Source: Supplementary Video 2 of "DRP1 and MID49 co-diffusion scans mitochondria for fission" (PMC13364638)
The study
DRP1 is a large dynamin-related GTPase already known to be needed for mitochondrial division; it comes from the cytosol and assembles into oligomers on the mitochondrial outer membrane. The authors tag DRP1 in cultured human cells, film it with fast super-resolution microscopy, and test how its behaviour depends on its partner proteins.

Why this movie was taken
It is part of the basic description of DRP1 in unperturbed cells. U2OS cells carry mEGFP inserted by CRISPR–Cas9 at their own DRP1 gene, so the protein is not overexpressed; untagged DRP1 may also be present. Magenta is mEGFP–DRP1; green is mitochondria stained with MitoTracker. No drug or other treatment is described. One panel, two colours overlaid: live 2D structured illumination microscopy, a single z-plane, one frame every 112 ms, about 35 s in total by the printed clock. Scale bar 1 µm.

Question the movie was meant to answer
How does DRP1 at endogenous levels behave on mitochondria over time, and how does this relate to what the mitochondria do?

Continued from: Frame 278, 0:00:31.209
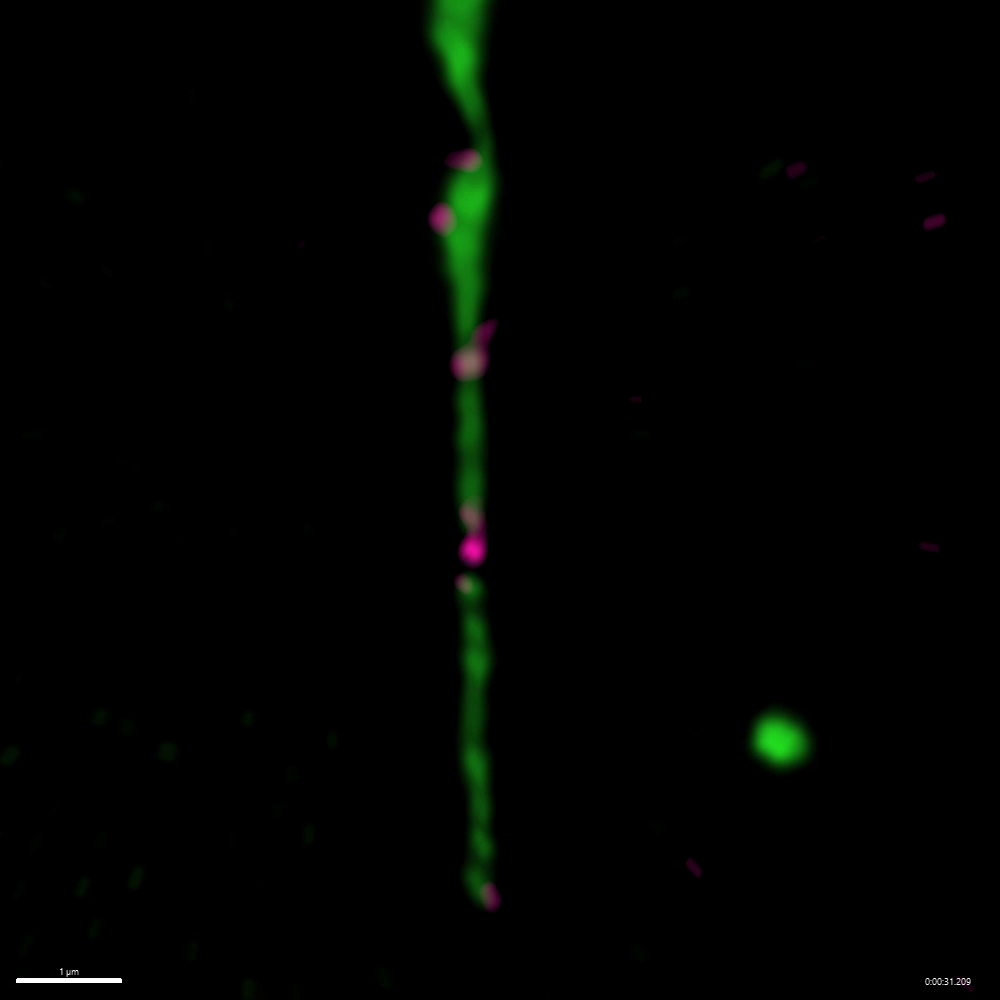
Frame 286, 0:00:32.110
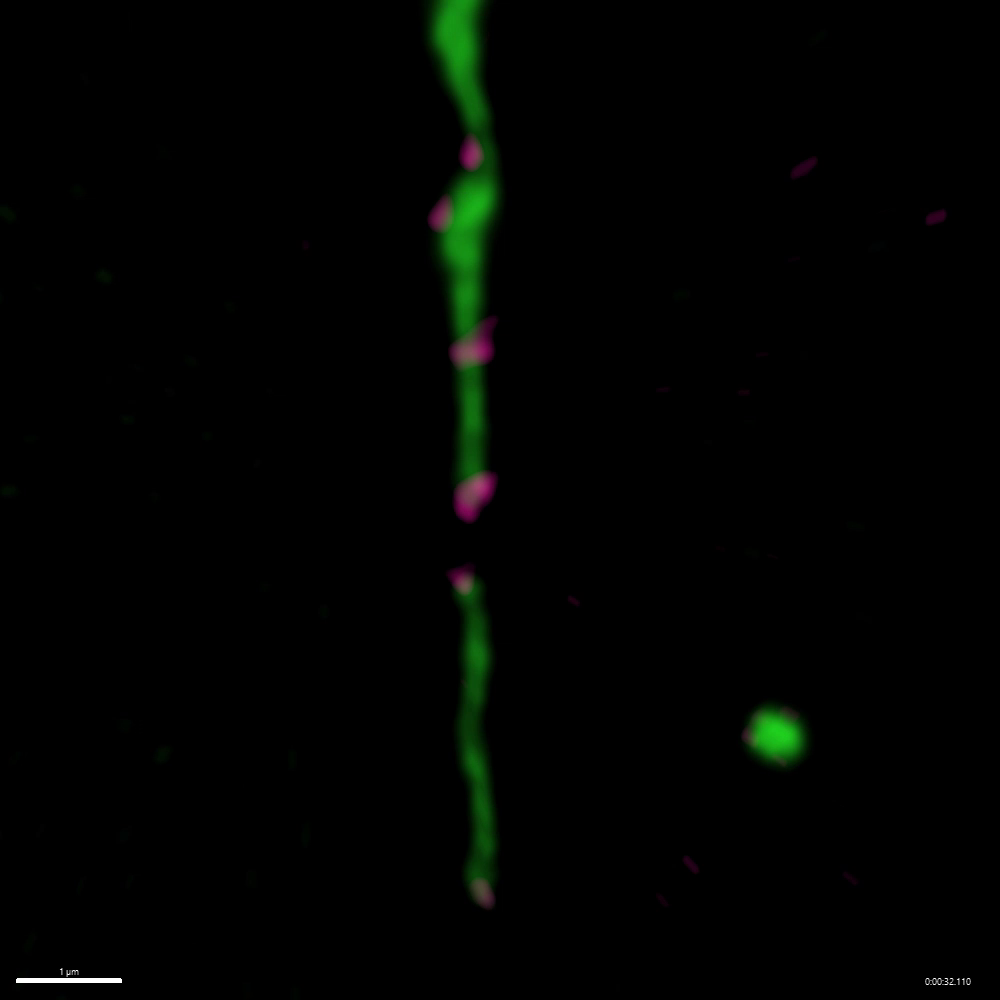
The mitochondrion has now almost certainly divided, and the DRP1 from the division site remains on both new ends. For about half a second a thin DRP1 bridge and a shrinking central spot, with no matrix signal, linked the two arms, suggesting an outer-membrane thread that outlasted matrix separation. The bridge is then lost within about 0.2 s, leaving a tapered tail on the shoulderward end that rounds up, as expected if the thread was cut near the distal arm and retracted. DRP1 could also have simply disassembled from it. The matrix gap widens to about 0.65 µm, mainly because the shoulderward end draws back; the distal end barely moves. DRP1 is shared unequally, the shoulderward cap growing as the central spot dims, probably by receiving its subunits.

At the shoulder, DRP1 spreads into two lobes across the intact tubule, so my expected consolidation there stalled. The neck's cluster rotates into the notch without severing it. The round mitochondrion regains a patch that soon weakens.

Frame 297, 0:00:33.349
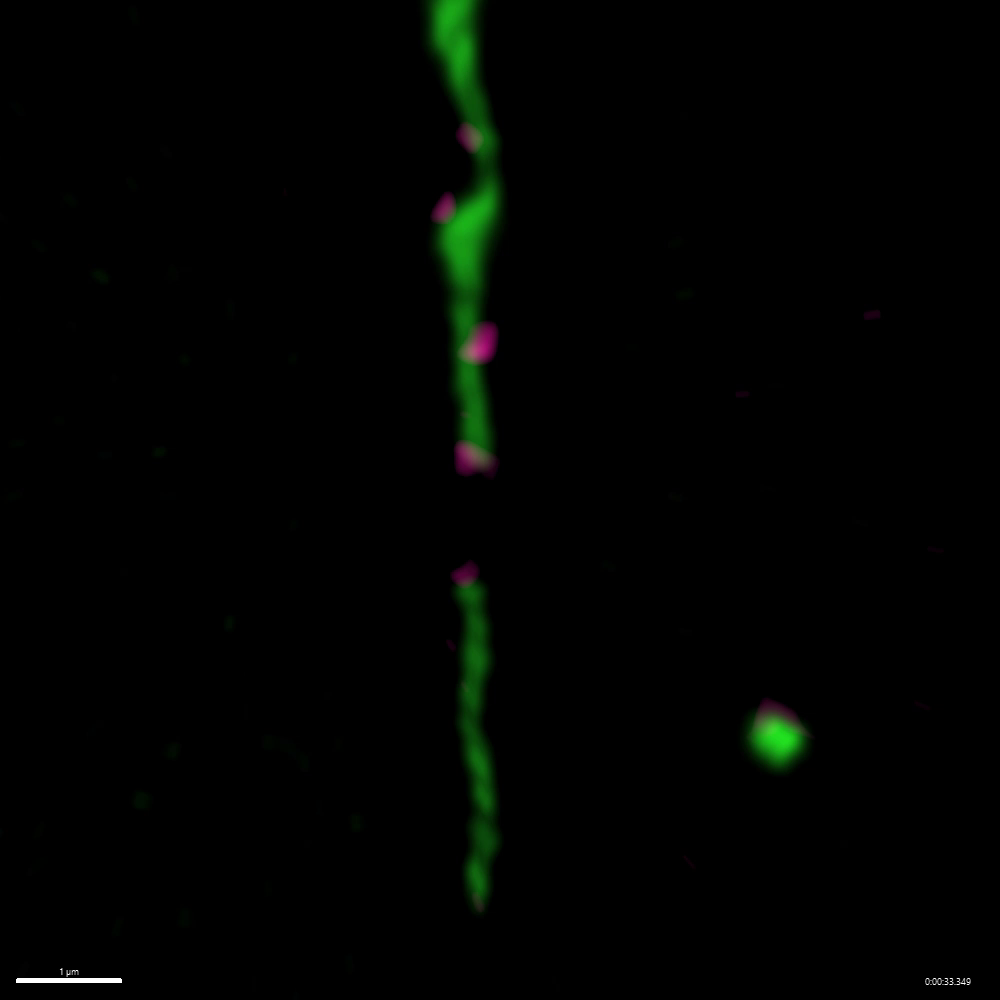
The two daughter ends are now separating freely, which makes an intact membrane thread unlikely. The shoulderward end draws back steadily by about 0.4 µm and its tubule shortens, widening the matrix gap to roughly 1.1 µm; the distal end stays put. Released membrane tension probably drives this, though a motor pull is possible. The DRP1 tail withdraws, DRP1 briefly extends along one flank, then forms a dimmer, flatter cap as matrix fills a blunt end. This fits a constriction-site oligomer loosening and losing subunits once its narrow tubule is gone. The distal end keeps its smaller cap.

At the old tip, the long-lived cap fades almost completely, so even persistent end-bound DRP1 eventually disassembles or leaves the plane. Shoulder DRP1 reunites into one compact lobe on one flank, so its two-lobed state was transient.

Near the wide portion, the neck lengthens while its notch cluster dims and moves about 0.15 µm away from the tip, still without cutting. DRP1 spreads over one edge of the round mitochondrion.

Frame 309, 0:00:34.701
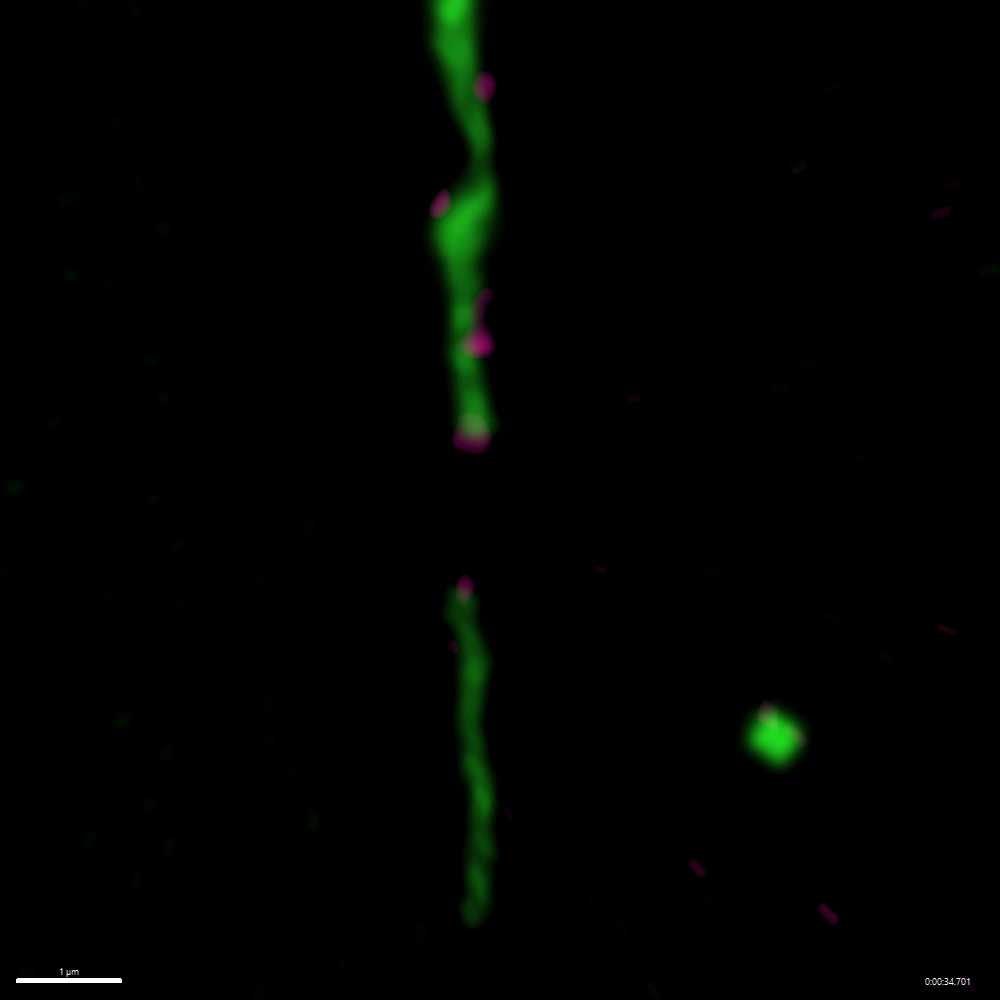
The two daughters continue to part, and their DRP1 caps outlast the cut by seconds. The shoulderward end draws back another 0.25 µm or so, more slowly than before, as expected when released tension runs down; its stub shortens while the shoulder assembly stays put. The distal daughter now shifts about 0.15 µm tipward at both ends, so it is moving as a whole, by drift or a motor pull. The matrix gap reaches roughly 1.4 µm. The shoulderward cap compacts briefly, then spreads evenly over the blunt end and dims, fitting gradual disassembly; the distal cap stays small. The old tip, now without visible DRP1, keeps its shape.

The shoulder assembly briefly arches toward the opposite flank, then thins into a flank tail without cutting. Near the wide portion, the notch cluster fades as another builds about 0.5 µm farther from the tip on the opposite flank, probably by fresh recruitment. The neck stays narrow without it, supporting another constricting force. Of the many assemblies followed, only the mid-tubule one led to division.

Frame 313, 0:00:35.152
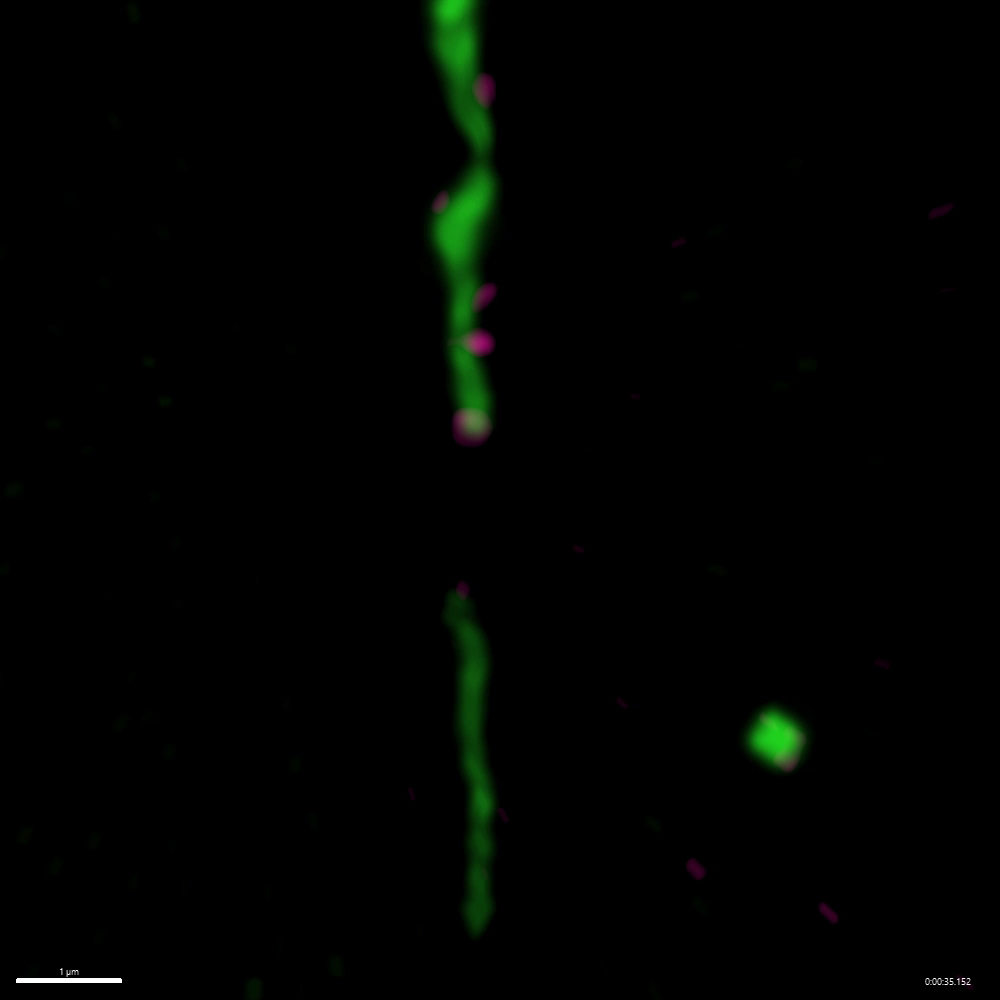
DRP1 left over from division now behaves differently on the two daughters. The shoulderward cap keeps roughly the same amount of DRP1 but moves back about 0.1 µm over the blunt end, now overlapping the matrix and no longer capping it from beyond, while the end itself barely retracts. This fits an oligomer relaxing over a wider membrane. The distal cap loses most of its signal and fades to a faint spot, probably by disassembly. The old tip extends about 0.1 µm and tapers while the cut end stays nearly still, so that daughter is now stretching, perhaps under a pull at its tip.

At the shoulder, DRP1's tail thins at its base and separates within about 0.2 s, then brightens as a distinct cluster. The main assembly stays compact on its flank without cutting the tubule. Near the wide portion, the neck stays narrow although no DRP1 is visible in its notch: the newer cluster lies about 0.6 µm away on one side, and the long-followed cluster on the swollen segment, about 0.4 µm away on the other, is dimming. DRP1 is therefore not visibly holding that constriction. The round mitochondrion loses one patch and gains another opposite.

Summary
DRP1 cycles from the cytosol onto the mitochondrial outer membrane, where its oligomers can squeeze the tubule using GTP hydrolysis. From the start, DRP1 sat at several sites on one continuous mitochondrion. Assemblies slid both ways, probably merged, split and changed flanks. Some vanished within a second or two, while others could be followed for most of the movie: the large one stayed on the swollen segment, passing between flanks several times, as expected if it travels around the membrane. Early on, a neck relaxed instead of dividing (by 8.9 s), and some assemblies spanned the tubule without narrowing it (10.7 s, 18.6 s).

The mid-tubule assembly ended up about 1.5 µm tipward of its starting position, partly moving along the tubule and partly carried with it, after probably joining a neighbour and redividing (14.4–15.9 s). It regained DRP1 and compacted by about 21.7 s, then held nearly still for roughly nine seconds. MitoTracker signal beneath it fell to about half that of the arms by 25 s and nearly to background by 27.9 s. The assembly came apart across a widening matrix gap by 31.2 s, and division was almost certain by 32.1 s. The ends separated to about 1.5 µm by 35.2 s, mainly because the shoulderward end drew back. Leftover DRP1 was shared about 4:1 in favour of that end; its cap fell to about half within 1.2 s and then largely persisted, while the distal cap nearly vanished.

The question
Endogenous-level DRP1 is highly dynamic, and most of its assemblies do not divide the mitochondrion. The one division followed an assembly that moved, compacted and stayed at one site (21.7–31.2 s), then left DRP1 on both ends. Its total DRP1 signal was not clearly higher before the cut than at the start, although the brightest part is clipped in the display, so compaction and staying put are the clearer changes. In contrast, the tubule-spanning assemblies at 10.7 s and 18.6 s cut nothing in this movie, so spanning the tubule is not enough. Earlier work in U2OS cells likewise found moving DRP1 assemblies that stop and divide mitochondria, and stable ones that do not (PMC4755738).

The movie answers partly. It shows the behaviour and its timing clearly, but for a single division. One plane cannot show whether rings close, matrix dye cannot time the membrane cut exactly, and no perturbation tests whether DRP1 caused the constriction. Untagged DRP1 would be invisible.

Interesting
1. The neck near the wide portion forms at about 14–19 s, then loses half its remaining matrix signal at about 28–30 s, with DRP1 beside it or absent, and does not divide. ER, actin or tension may narrow it before DRP1 engages. I am fairly sure of the mismatch, unsure of the cause. Film ER and actin markers in 3D, with and without DRP1 depletion or actin inhibition.

2. Matrix signal at the division site is nearly gone by 27.9 s, about four seconds before the ends part, and a DRP1 bridge then spans the matrix gap for about 0.9 s (31.0–31.9 s). Matrix separation may precede the outer-membrane cut, which may fall near one side of the oligomer. In neurons, the inner compartment can constrict independently of the outer membrane (PMC5472732). Moderately sure; image outer-membrane, inner-membrane and DRP1 labels together across many divisions.

3. The two new ends inherit and keep DRP1 unequally. Another division filmed in the same study shared it more evenly (less than 2:1), while earlier work also saw one end inherit most of it (PMC4755738). Here the distal end nearly loses its cap within about 4 s, whereas its old tip kept one for over 30 s, though gradually weakening. Where the cut falls within the oligomer may set the split, and adaptors or curvature may set retention. The contrast is clear, but it is only one example. Measure inherited DRP1, cap lifetimes, adaptor levels and FRAP recovery at old and new ends.

